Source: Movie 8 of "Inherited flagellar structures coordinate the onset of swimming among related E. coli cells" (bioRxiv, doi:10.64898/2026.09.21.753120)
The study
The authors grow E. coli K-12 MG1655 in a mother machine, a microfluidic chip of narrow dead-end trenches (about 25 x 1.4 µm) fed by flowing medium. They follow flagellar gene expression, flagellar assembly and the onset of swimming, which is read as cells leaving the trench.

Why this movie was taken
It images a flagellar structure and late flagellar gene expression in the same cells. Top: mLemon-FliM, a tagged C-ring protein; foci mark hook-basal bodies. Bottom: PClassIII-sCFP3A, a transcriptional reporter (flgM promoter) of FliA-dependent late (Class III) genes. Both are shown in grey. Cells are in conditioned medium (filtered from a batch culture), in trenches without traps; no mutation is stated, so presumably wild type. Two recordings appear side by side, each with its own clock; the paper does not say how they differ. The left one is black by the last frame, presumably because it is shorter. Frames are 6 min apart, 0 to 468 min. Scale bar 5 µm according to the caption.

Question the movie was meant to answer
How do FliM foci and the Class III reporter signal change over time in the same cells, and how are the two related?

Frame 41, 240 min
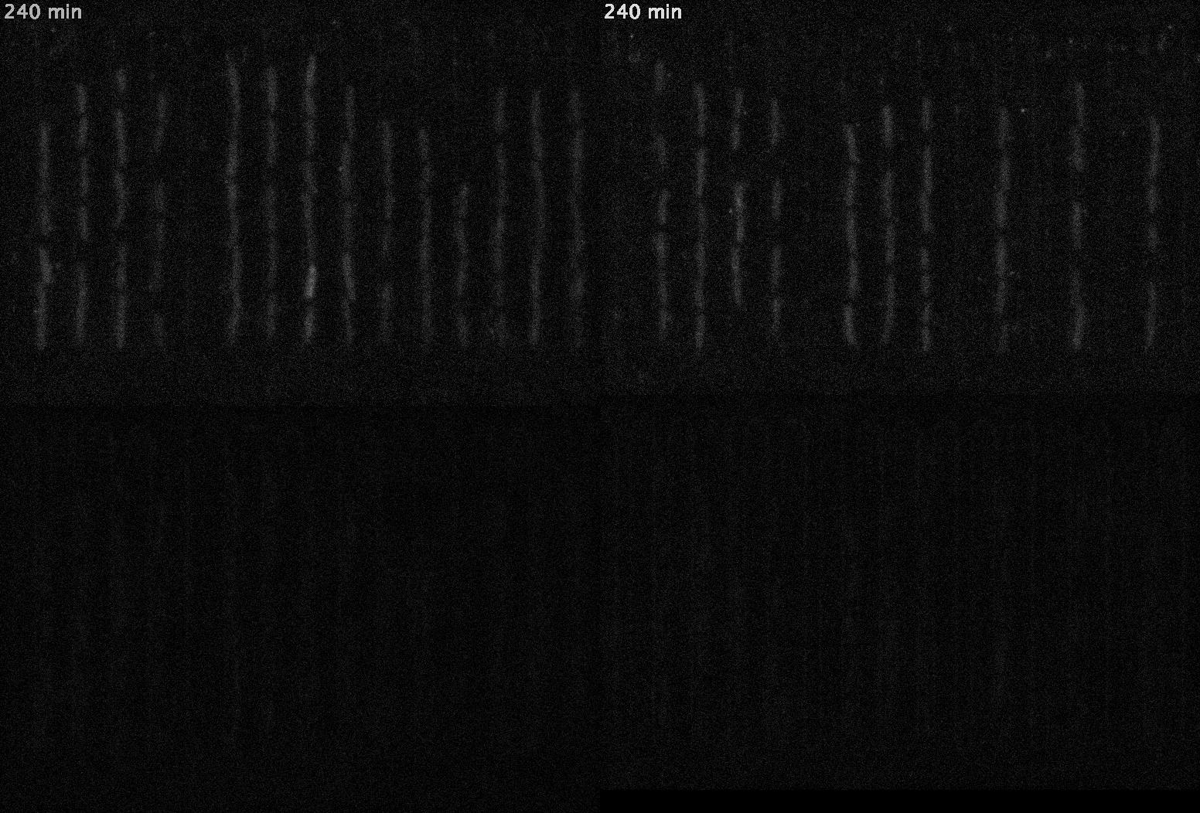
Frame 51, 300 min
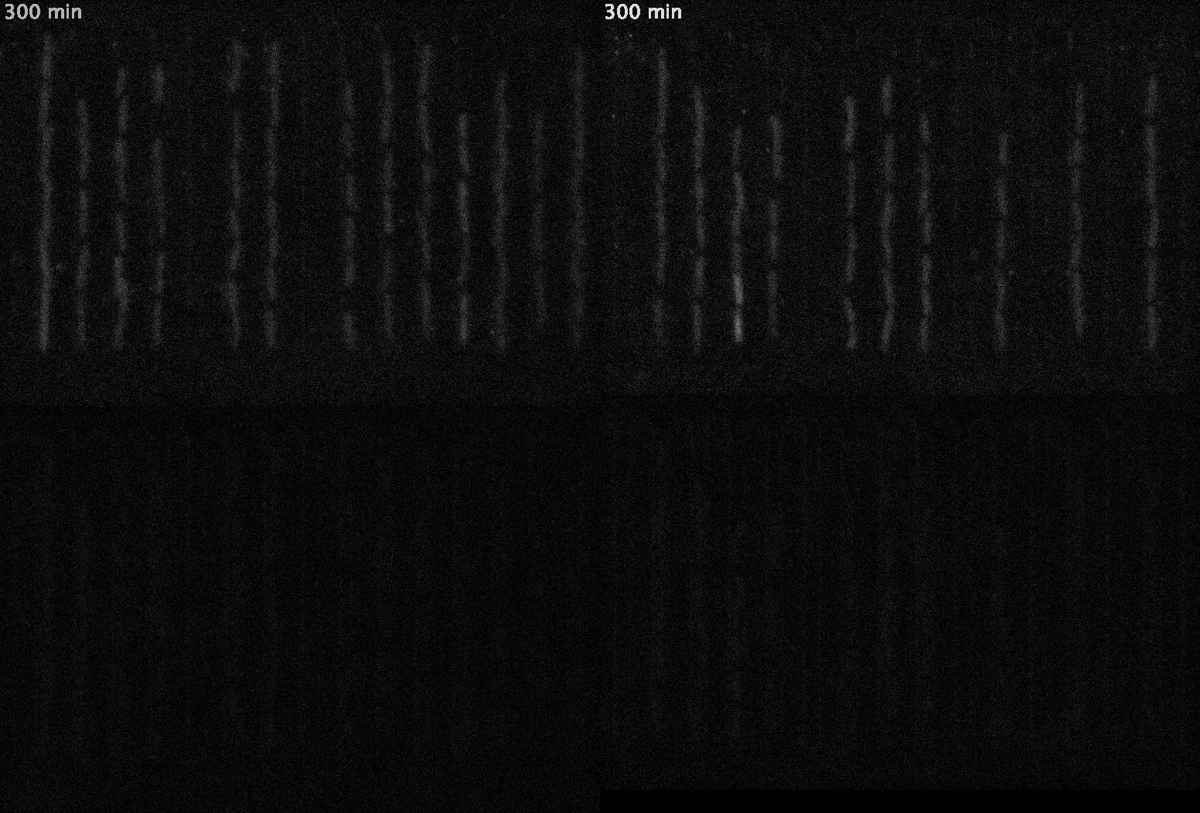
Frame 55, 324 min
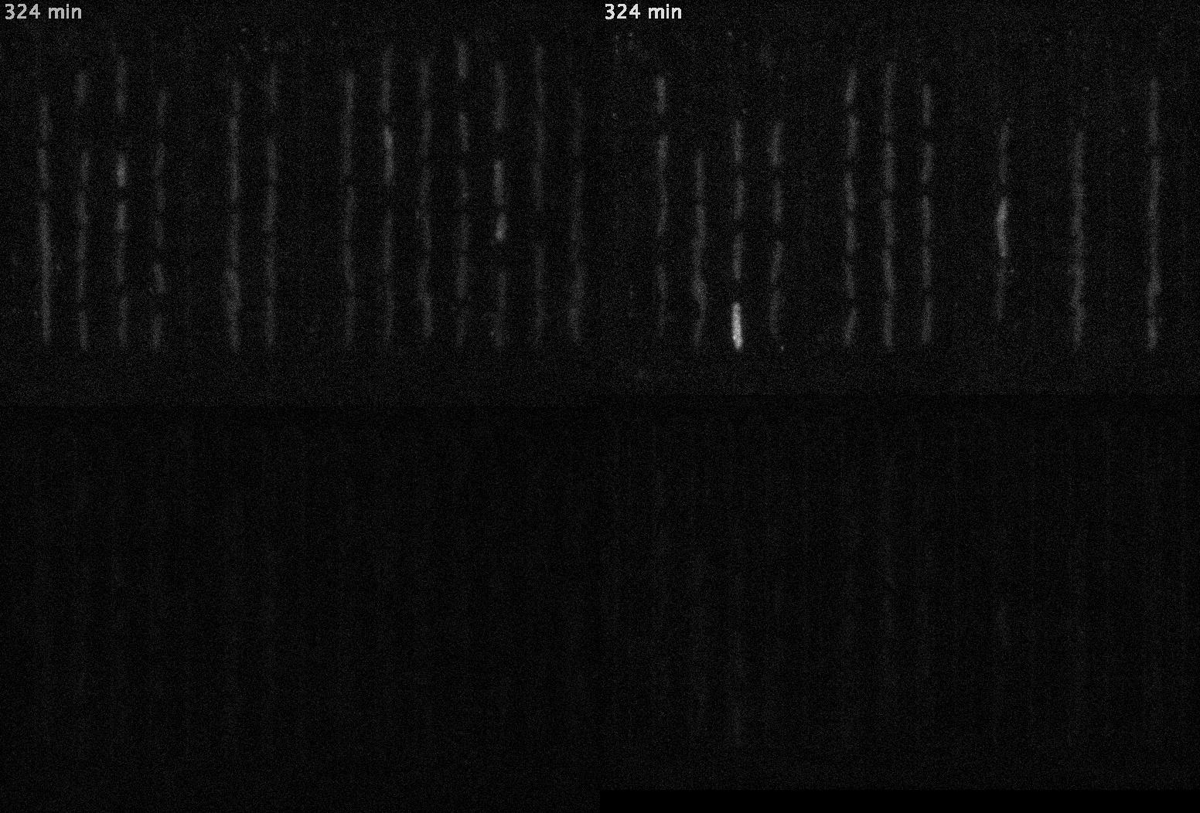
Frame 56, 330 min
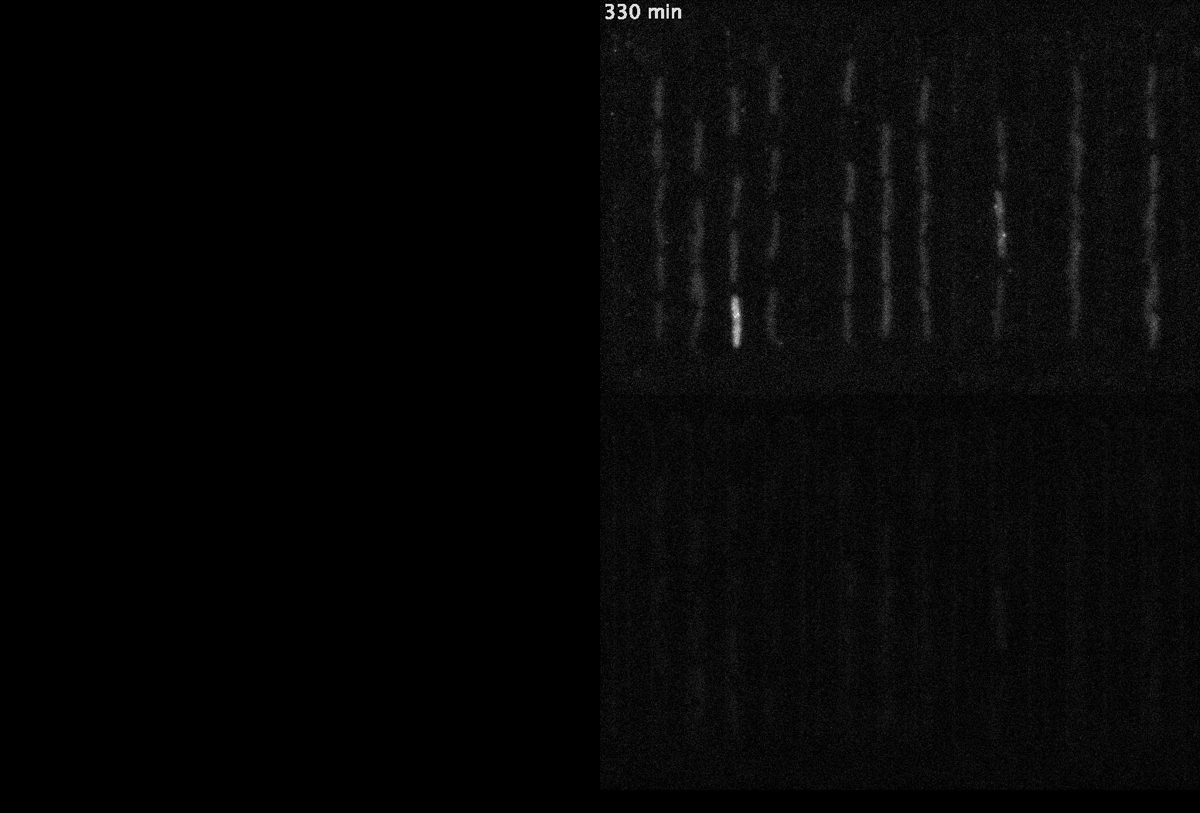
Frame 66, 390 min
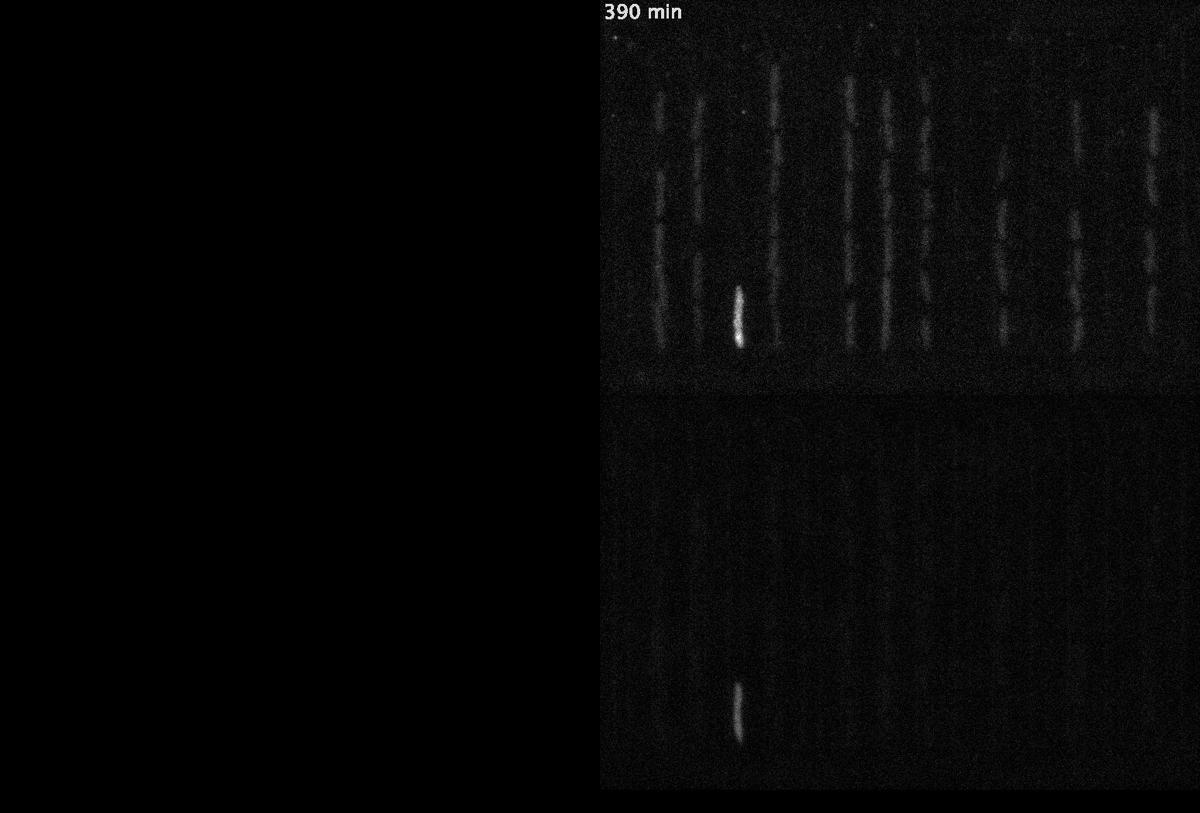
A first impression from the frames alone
Late-gene activation order is the reverse of FliM abundance. From about 318 to 360 min the dead-end cell of the third lineage is the brightest mLemon-FliM cell in the field and already shows spots, yet its Class III signal stays near background until 366 min. The eighth-lineage cell starts its FliM rise later and reaches a lower level, but is Class III-positive by about 330 to 342 min and bright by 360 min. In the same field and medium, the delay from FliM rise to late expression therefore differs several-fold, in the opposite direction to FliM amount. Inference: a later step than C-ring supply (rod, hook, export-gate completion, or the FlgM to FliA ratio) sets the timing. A strong Class II pulse might even delay release by making many incomplete bodies compete for scarce rod or hook parts, or by making more FlgM from its Class II-dependent promoter.

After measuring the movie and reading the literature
Brightest FliM cell turned on late genes last
In one of the three E. coli lineages that switched on late flagellar genes in this movie, the cell held more of a tagged motor protein than the other two and yet switched on later; whether that is because the protein was not built into motors or because a later step was slow could not be settled from this movie.

Three lineages in this movie switch on late (Class III) flagellar genes. In one of the three, the cell was brighter in tagged FliM, a basal-body ring protein, and yet later. That much is seen. Why is untested: the movie has no hook or export label, and counting FliM spots did not settle it.

The dead-end cell of the third lineage rose from about 2 to 6 times the quiet-cell FliM level between 282 and 342 min, while its late reporter stayed near background until 366 min. The eighth lineage rose at 324 min, reached about half that concentration, and was weakly reporter-positive from 330-336 min. Bleed-through would give the opposite pattern. The size of the difference is soft: 84-90 versus 6 min by earliest detection, about 60 versus 30 min by a stronger level, and the stronger level is reached only 12 min apart. The earliest signal is slight, and control reporter signal covaries with FliM (r 0.59). The third activating lineage, in the left recording, fires at moderate FliM like the eighth.

What FliM brightness means is the weaker link. By eye the third-lineage cell looks smooth and the eighth more spotted, but the counts do not prove it. The third-lineage parent had 3-4 weak candidates at 336-342 min without late expression, and its daughter activated at 366 min with none above the same threshold. The eighth had about two at 330 and five weak ones at 348; with a strict cut both have 0-2. The third-lineage parent divided at 342-348 min and shared its FliM. Totals per cell are ambiguous because the long eighth-lineage object may be two cells.

The tag is an extra fliL-mLemon-fliM cassette on a plasmid without fliN, so free FliM may exceed what basal bodies take up. I favour an unassembled pool (about 0.45) over a slow later step (about 0.3), as inference.

The idea that a strong pulse delays release rests on one cell. In Movie 4, eight events gave a positive but non-significant relation between lag and early-gene level (rho 0.50, p 0.21); the paper's own population trend is the reverse (Fig. 3C-D).

The paper already says late genes follow accumulation of FliM foci, with long variable delays at one to three foci (Fig. S8). I found no comparison of total FliM with lag. In B. subtilis, FliM is diffuse without basal bodies and forms puncta as they assemble (PMC12153297). What is left is one lineage warning against reading FliM brightness as a clock for late genes.

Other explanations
1) A step after the C-ring (rod, hook, gate, FlgM:FliA) is slow in L3. For: known FlgM checkpoint; 3-4 candidate spots in the L3 parent 24-30 min before Class III. Against: spots weak (SNR 1.6-3.6), no hook or FlgM label. Untested; about 0.3.
2) Plasmid copy number or uncoupled FliM expression makes L3 bright without a matching flagellar programme. For: plasmid cassette. Against: L3 later makes strong Class III signal and leaves. Untested; about 0.15 as sole cause.
3) A strong pulse itself slows release (competition for parts, or extra FlgM). For: the brightest cell is late; Movie 4 sign is positive (rho +0.50, p 0.21, n=8). Against: not significant; the paper's population trend is the reverse (Fig. 3C-D). About 0.05.
4) Aggregate of tagged FliM: looks smooth and is shared at division; under 0.05.
5) Bleed-through, clipping or panel offset as main cause: not supported. Segmentation of L8 as one or two cells affects totals but not mean intensities.

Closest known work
Nearest: the source preprint itself (opened), same movie; late genes follow focus accumulation with variable delay. Left as new: only that total FliM brightness was out of order with Class III in 1 of 3 lineages. PMC12153297 (opened, passages; B. subtilis): FliM-GFP is diffuse without basal bodies and forms puncta as they assemble; early bodies precede rod completion. Differs: species, induced system, no late-gene readout. PMC5809477 (opened, passages; Salmonella model): Class 3 delay set by FlgM-FliA until functional hook-basal bodies exist, also after division. Differs: simulation, no FliM measurement. PMC7064772 and PMC4161238 (abstract openings only): E. coli FliM is found in cytoplasm and motor and varies between cells; switch proteins exchange with free pools.

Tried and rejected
Automatic DoG focus counts: rejected because bright uniform CFP cells give similar peaks. Residual counts after subtracting a local cell profile: kept but inconclusive; the injection test also credits pre-existing peaks, so its recall (0.72-1.00) is an upper bound. My earlier readings that L8 had clearly more spots, that L8 did not divide, and that per-cell totals were similar at onset are withdrawn as not established. Bleed-through, clipping and panel offset were checked as causes. Movie 4 lag test not significant; several apparent events lacked a mother-cell Class II trace and were dropped. Not run: diffuse fraction, FliM-matched CFP controls, exits against FliM in Movies 5-7.

